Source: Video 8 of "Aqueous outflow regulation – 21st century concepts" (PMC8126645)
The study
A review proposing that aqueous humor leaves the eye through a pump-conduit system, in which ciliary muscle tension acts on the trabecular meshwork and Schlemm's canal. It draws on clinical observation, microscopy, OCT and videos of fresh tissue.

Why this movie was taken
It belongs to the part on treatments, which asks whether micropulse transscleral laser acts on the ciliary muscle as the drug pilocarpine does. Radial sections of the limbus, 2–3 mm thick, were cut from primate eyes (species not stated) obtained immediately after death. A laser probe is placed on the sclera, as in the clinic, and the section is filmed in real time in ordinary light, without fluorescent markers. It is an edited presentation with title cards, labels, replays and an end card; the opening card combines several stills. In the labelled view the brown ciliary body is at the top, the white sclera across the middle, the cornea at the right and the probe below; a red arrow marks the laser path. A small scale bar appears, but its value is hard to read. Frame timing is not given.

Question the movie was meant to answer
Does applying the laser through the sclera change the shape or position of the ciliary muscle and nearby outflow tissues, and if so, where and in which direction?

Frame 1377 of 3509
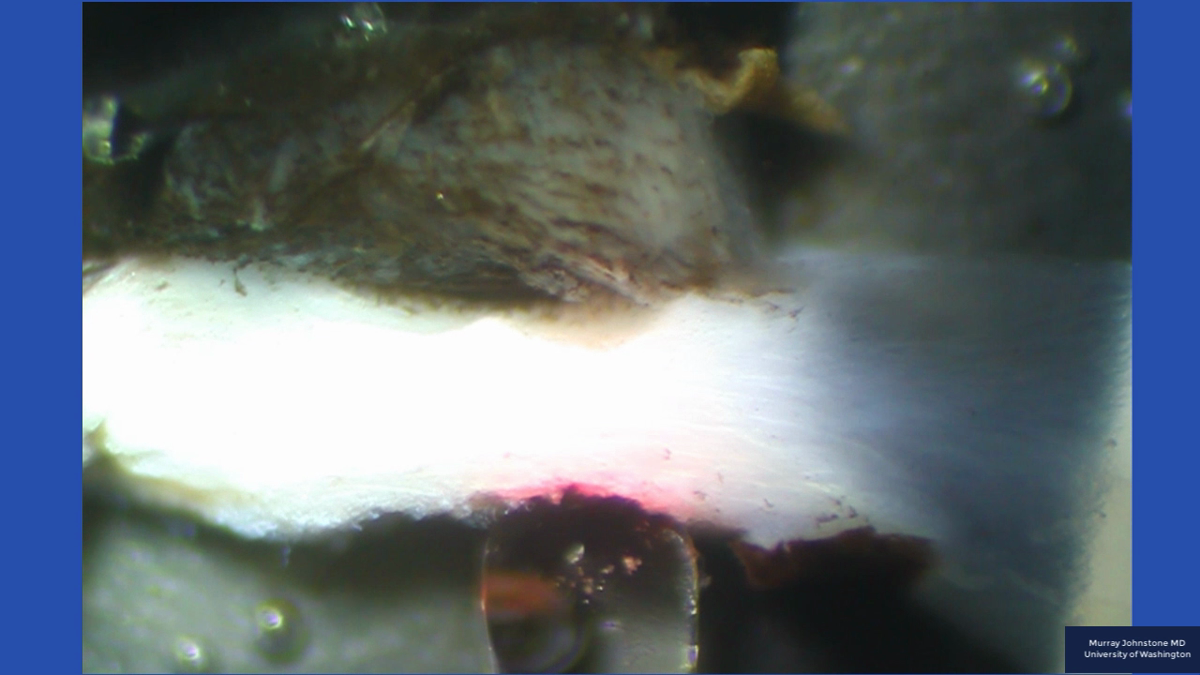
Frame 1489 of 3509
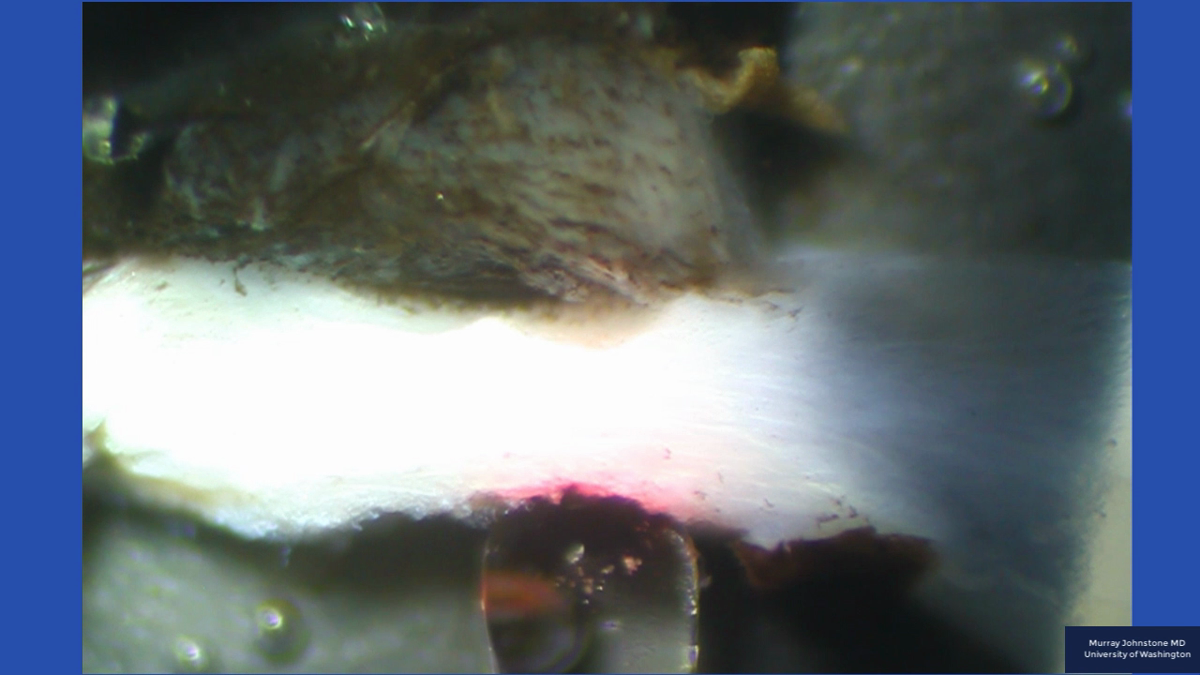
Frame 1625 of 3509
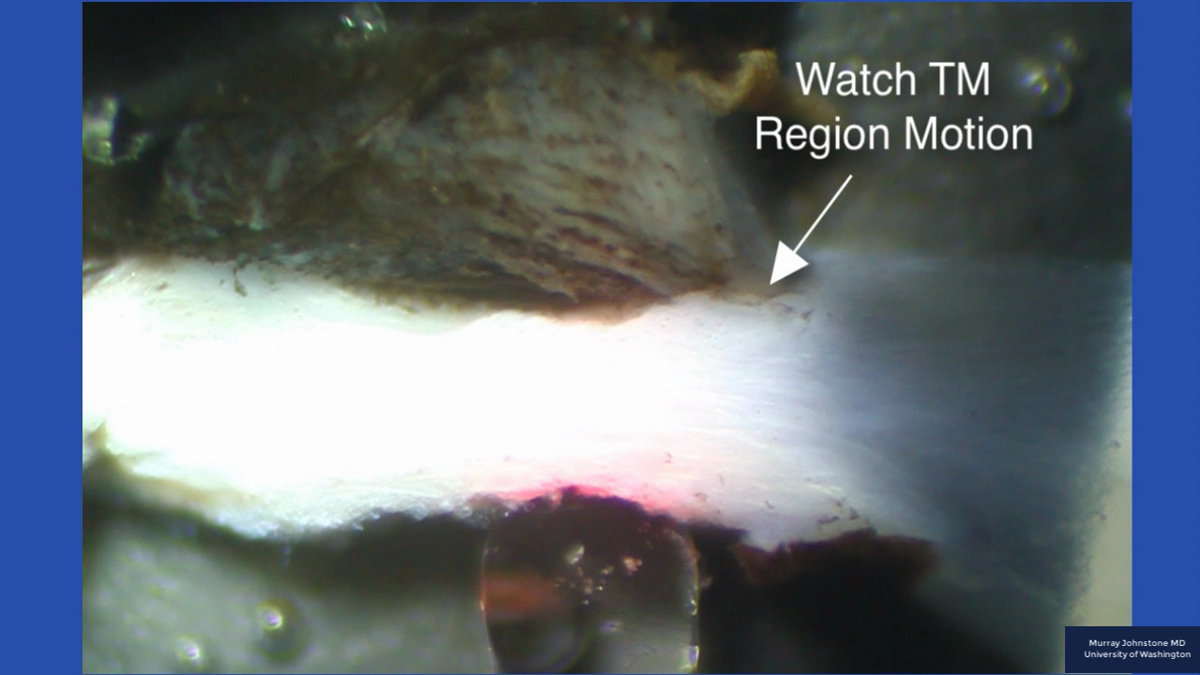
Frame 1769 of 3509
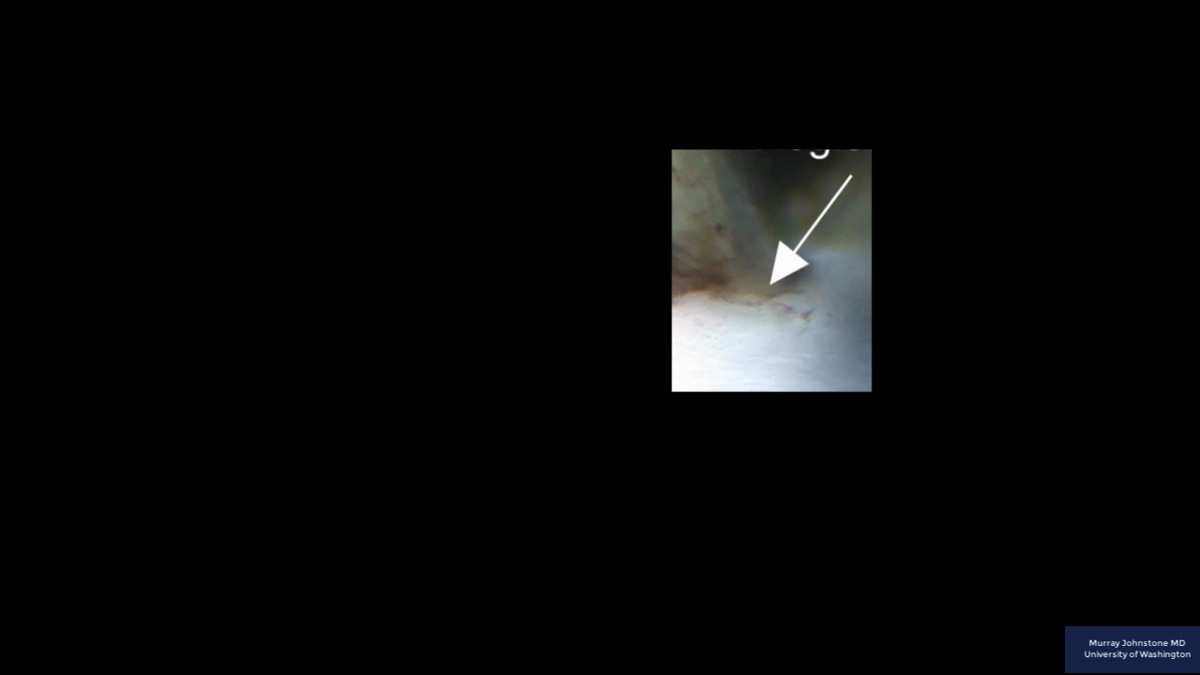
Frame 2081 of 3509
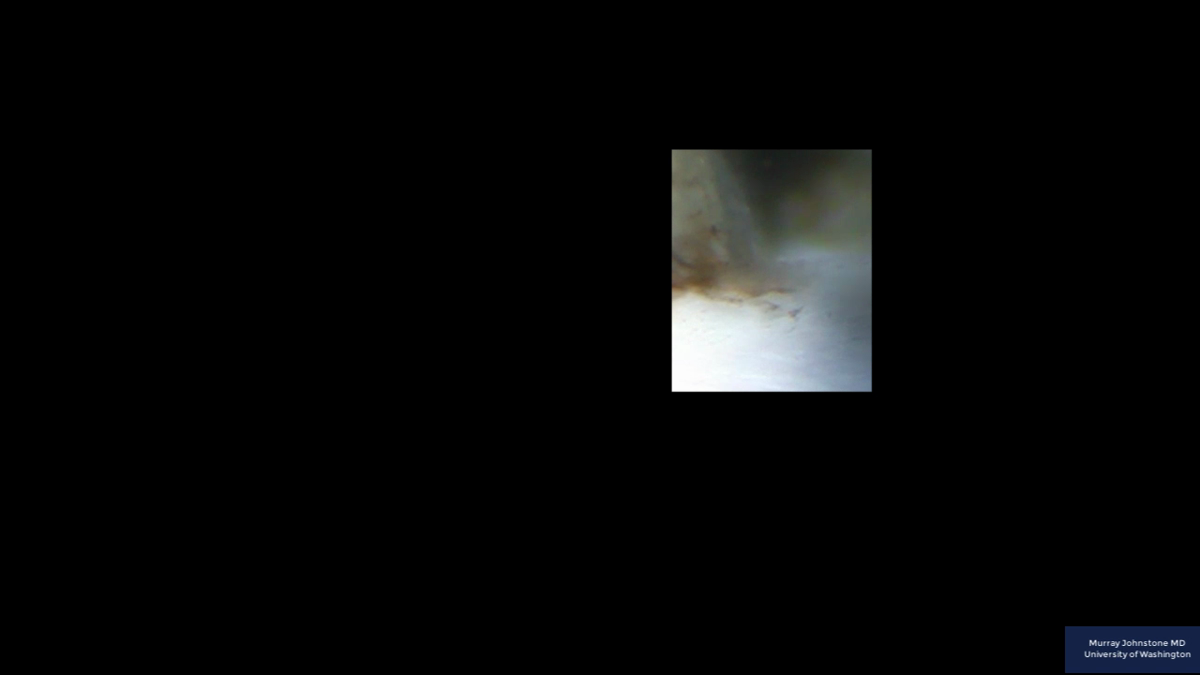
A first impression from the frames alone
The deformation has a lasting backward shift and a largely reversible inward bow. Seen: tissue beside the meshwork moves backward and keeps nearly all of that shift to the end of each full pass. The limbal wall and inner muscle border lift inward while the strands shorten, then settle more than half of the way back after shortening stops. Inference: permanent shrinkage and a temporary thermal effect (swelling, bending or fluid expansion) occur together. Inward motion recorded during firing would therefore overstate the lasting inward displacement of the outflow tissue. The background describes one muscle-like effect and does not predict two time courses.

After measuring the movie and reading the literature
Laser's backward pull stays; inward lift partly relaxes
In one slice of primate eye filmed during one laser firing, tissue beside the eye's drain was pulled backward and inward together, and within about two to three seconds after the laser stopped it kept over 90% of the backward shift but lost about two thirds of the inward shift.

The movie shows one laser firing through the sclera of one primate limbal slice, replayed many times. No temperature, side view, second slice or longer cooling is available, so the cause of what follows is untested.

The red aiming light gives a clock: it dims when treatment starts and returns when it ends. With the card's 3 s setting, each pass keeps 1.7-2.8 s of cooling. Specks near the meshwork move backward and inward together while the laser fires. When it stops, the path turns. Four of four patches that moved back 9 px or more keep 86-97% of that shift. The inward shift behaves differently: at the meshwork speck it falls from 3.6 to 0.9-1.3 px, with a time constant near 1 s.

The first reader's wording is too broad. More than half of the inward shift reverses in every replay in only 3 of 7 patches: two overlapping meshwork patches and the iris root. The angle and outer limbus give back about half, the outer cornea rather less, and the inner limbal wall only about a third. The middle of the muscle moves outward, not inward, and stays; the anterior ciliary body reverses its backward motion during firing. The rebound at the meshwork also has a small forward part. Before firing the same method gives 0.2 px, and posterior ciliary body hardly rebounds.

Heat-dependent expansion, bending or tension fits the timing and the decay. Elastic recoil in direction-dependent tissue is the main rival. Sharpness at both limbus and iris dips during firing and recovers fully or partly, which counts against a purely in-plane reading; rigid tilt or magnification explains little more than half of the rebound, but non-rigid bending out of the plane cannot be excluded. 'Lasting' means under three seconds.

The source review reports muscle shrinkage and backward spur movement, not the rebound. Fig. 10 shows forceps tension moving the spur backward and inward, with recoil on release. Recoil after micropulse is already in print: PMC6205680 describes the same group's monkey-eye experiment grading recovery against energy, and PMC12568817 summarizes a 'transient inward and posterior movement'. What I did not find is the separation by direction or the one-second decay, but the original abstracts were not readable. I class this as a new case of a known kind, seen in one firing. The practical point is modest: inward motion measured at the meshwork during firing overstates what remains seconds later.

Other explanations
1. Elastic or viscoelastic recoil with direction-dependent stiffness (about 28%). For: recoil after micropulse is in print (PMC6205680); release of forceps tension recoils (Fig. 10). Against: the backward shift barely relaxes, so the shrinkage load remains. Not excluded.

2. Out-of-plane tilt or focus change (about 18% as main cause). For: sharpness falls about 8% at the limbal speck (1.21 to 1.12, ending 1.28) and about 8% at the iris (0.91 to 0.84, ending 0.88), while probe, bubble and outer sclera stay steady. My first draft wrongly said the iris did not follow. Against: the rebound is poorly described by a rigid field (translation 46-48%, similarity 53-57%, affine 55-58%; scale change 0.3%). Non-rigid oblique bending is not excluded.

3. Refraction by warm fluid (about 3%): a beam-centred gradient should move the limbal specks mainly sideways, but their reversible part is mainly vertical (inference).

4. Brightness or saturation moving the white edge (about 1% for the specks, matched at 0.92-0.99). Edges over the beam are unreliable (match down to 0.37) and not used.

5. Camera drift: too small; corrected with bubble and probe, pre-firing residual 0.2 px.

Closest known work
PMC6205680 (opened), nearest with detail: reports Johnstone 2017 in M. fascicularis eyes. The spur moves posteriorly and inward; recoil of muscle, spur and meshwork is graded against energy (nearly full recovery at low energy, none above about 150 J equivalent). Same: partial, energy-dependent recovery. Differs: one recovery percentage, not split by direction, and no seconds-scale time course in the passages read.

PMC12568817 (opened), nearest wording: 'transient inward and posterior movement' plus posterior displacement of spur and meshwork, with recovery depending on energy. Differs: no split of retention by direction.

PMC9525712 (opened), PMC10095597 (opened), PMC11172512 (opened): cite muscle shortening or contraction only.

Left as new: the unequal retention of the two directions at the meshwork and the roughly 1 s decay, n = 1 firing. The ARVO abstracts (2017 no. 3468; 2019) were not read and may already contain it.

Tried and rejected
- Replays as replicates: rejected; the same clip recurs.
- First tracking with a 14-px search clipped at its limit; repeated with 26 px.
- Dense optical flow: unreliable inside saturated sclera and on overlaid text; used only as a map.
- Patches just above the beam: poor match, dropped.
- Rigid tilt, magnification and drift: do not explain the rebound alone; non-rigid bending remains possible.
- Wall thickening versus whole-wall lift: not resolved; the outer limbus carries about 2.5 px of the inner wall's 5.8 px.
- 'More than half of the inward motion reverses' as a general statement: rejected, true in 3 of 7 patches.
- Micrometre conversion: no legible scale.

